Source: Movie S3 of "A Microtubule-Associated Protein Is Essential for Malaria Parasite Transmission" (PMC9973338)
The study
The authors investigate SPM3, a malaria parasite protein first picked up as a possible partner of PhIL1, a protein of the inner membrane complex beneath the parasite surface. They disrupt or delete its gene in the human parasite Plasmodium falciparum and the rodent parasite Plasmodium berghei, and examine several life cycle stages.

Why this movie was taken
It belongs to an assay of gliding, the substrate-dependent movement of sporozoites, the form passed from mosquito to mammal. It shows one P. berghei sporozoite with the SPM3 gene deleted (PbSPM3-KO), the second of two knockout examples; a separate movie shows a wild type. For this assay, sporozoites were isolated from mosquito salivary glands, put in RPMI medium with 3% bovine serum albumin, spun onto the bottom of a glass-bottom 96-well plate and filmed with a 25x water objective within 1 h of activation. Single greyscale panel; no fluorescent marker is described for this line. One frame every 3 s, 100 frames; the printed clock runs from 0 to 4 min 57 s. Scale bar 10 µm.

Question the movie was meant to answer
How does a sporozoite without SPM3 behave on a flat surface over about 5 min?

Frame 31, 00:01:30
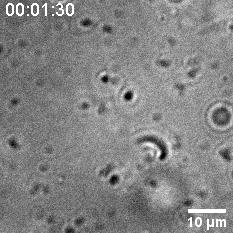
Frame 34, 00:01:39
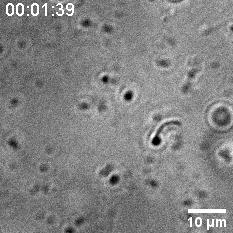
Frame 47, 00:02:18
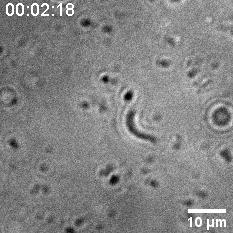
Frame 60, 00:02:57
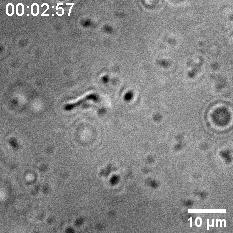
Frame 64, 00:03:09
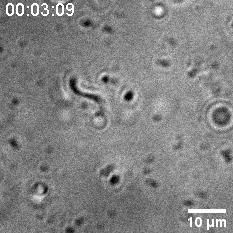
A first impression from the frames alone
Travel is always clockwise although the cell repeatedly turns over. Seen: all seven short advances and the roughly 270° wheeling (01:39-02:18) run clockwise in this view, toward the concave side, although the curve mirrors in flips and rolls between them. Established: wild-type circling has a preferred direction, mostly counter-clockwise, which is taken to reflect a preferred side against the substrate. Inference by geometry: an end-over-end fall alone puts the opposite face down, and clockwise travel then requires the other end to lead. A fall plus a roll about the long axis restores both face and leading end. So either drive can run toward both ends, or paired flips and rolls usually restore one polarity and some end swaps were missed at 3 s spacing.

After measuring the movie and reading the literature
One mutant malaria parasite glides only clockwise
One malaria parasite lacking SPM3 repeatedly glides about one body length, stands on end and lies down again, and every glide bends clockwise, while the one normal parasite in the companion movie only circles counterclockwise; clockwise gliding is already known from a different microtubule mutant.

What cannot be tested comes first: no marker shows the apical end, frames are 3 s apart and depth is not recorded, so the leading end and the face on the glass are inferred.

What is seen: this SPM3-knockout sporozoite glides about a body length along its own curve, its front tip changes, it stands on end for a few seconds, lies down, and glides again, seven times. The first reader said that all glides turn clockwise. That is right: 33 of 35 slides over 0.8 um are clockwise, and the two others are jitter while stuck and a landing shape. Beads drift steadily right whichever way the cell goes, so flow is not turning it. With the same code, the one wild-type cell is counterclockwise in 99 of 99 pairs. The second knockout cell is mostly clockwise but has one clear counterclockwise run. So 'always clockwise' holds for 1 of 2 knockout cells, and the sample says nothing firm about the mutant as a group.

The reader's puzzle was that an end-over-end turn should make the other end lead. I favour, at about 65%, a picture without an end swap: the front glides up off the glass, the tail follows along the track, the cell stands on its tail, and the front comes down ahead. In 11 of 11 rising frames the rear part lies exactly on the previous outline; a simulated stiff somersault leaves the outline once the body is well shortened, though only a few frames are shortened enough to tell. In the second knockout the front tip defocuses while the tail stays sharp, and the authors' arrows keep the apical end in front across a stand. Against this, the tail fades in 5 of the 11 rising frames, and the dot sits where the front tip was, as a somersault would also give. Alternating ends are not excluded.

If the apical end leads, clockwise gliding means that the opposite face from the wild type's is down. The source paper names the gait helical and speculates about microtubule polarity, but gives no direction for the knockout in the text and Fig. 4. The nearest result is that sporozoites with fewer microtubules glide clockwise more often (PMC6669926); Toxoplasma uses opposite sides for helical and circular gliding (PMC11631758). This is a new case of a known kind. Counting directions in the authors' recordings, with an apical marker and faster imaging, would settle it.

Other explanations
1. Somersault about the front tip, the other end then leading (about 20%). For: dot position; tail fading in 5 of 11 rising frames. Against: tail on track in 11 of 11, S2 defocus at the front. Not excluded.
2. Somersault plus roll restoring end and face, steps missed at 3 s (about 10%); the rolls at 72-73 and 80-81 fit.
3. Passive turning by flow (under 2%): bead drift is one-way.
4. Display mirrored between S1 and S3 (about 5%, affects only the comparison with wild type): same stated assay and objective, S1 agrees with the text; not checkable.
5. One cell's habit, not the mutant's: open. 1 all-clockwise cell, 1 mixed cell, 1 wild type.

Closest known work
Nearest: PMC6669926 (opened, passages). P. berghei sporozoites with fewer microtubules glide more often in an apparent clockwise direction, and slower; put down to disturbed dorsoventral polarity. Same: species, stage, 25x, 3 s, microtubule defect, clockwise shift. Differs: tubulin mutants; no helical stand-and-fall gait in the passages read. Left as new: clockwise flat phases within the helical gait of an SPM3 knockout.
PMC11631758 (opened, passages): Toxoplasma helical gliding starts left side down, circular gliding right side down; Plasmodium sporozoites left for future work.
PMC4286792 (opened, passages): ookinetes move in left-handed helices; flat clockwise views do not fix 3D handedness.
PMC10499027: tried, not in the open collection, not read.
PMC9973338 (source, opened): helical gait without direction.

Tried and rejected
Flow and stage drift as cause. A universal clockwise rule for knockouts: rejected by S2 frames 20-23. Tail darkness as proof of which end lifts: mixed on the full set, so withdrawn as proof; the earlier profile had missed several rising frames. S2 masks at 28 and 62 are incomplete, so pairs 27-28, 28-29, 61-62 and 62-63 are unreliable.

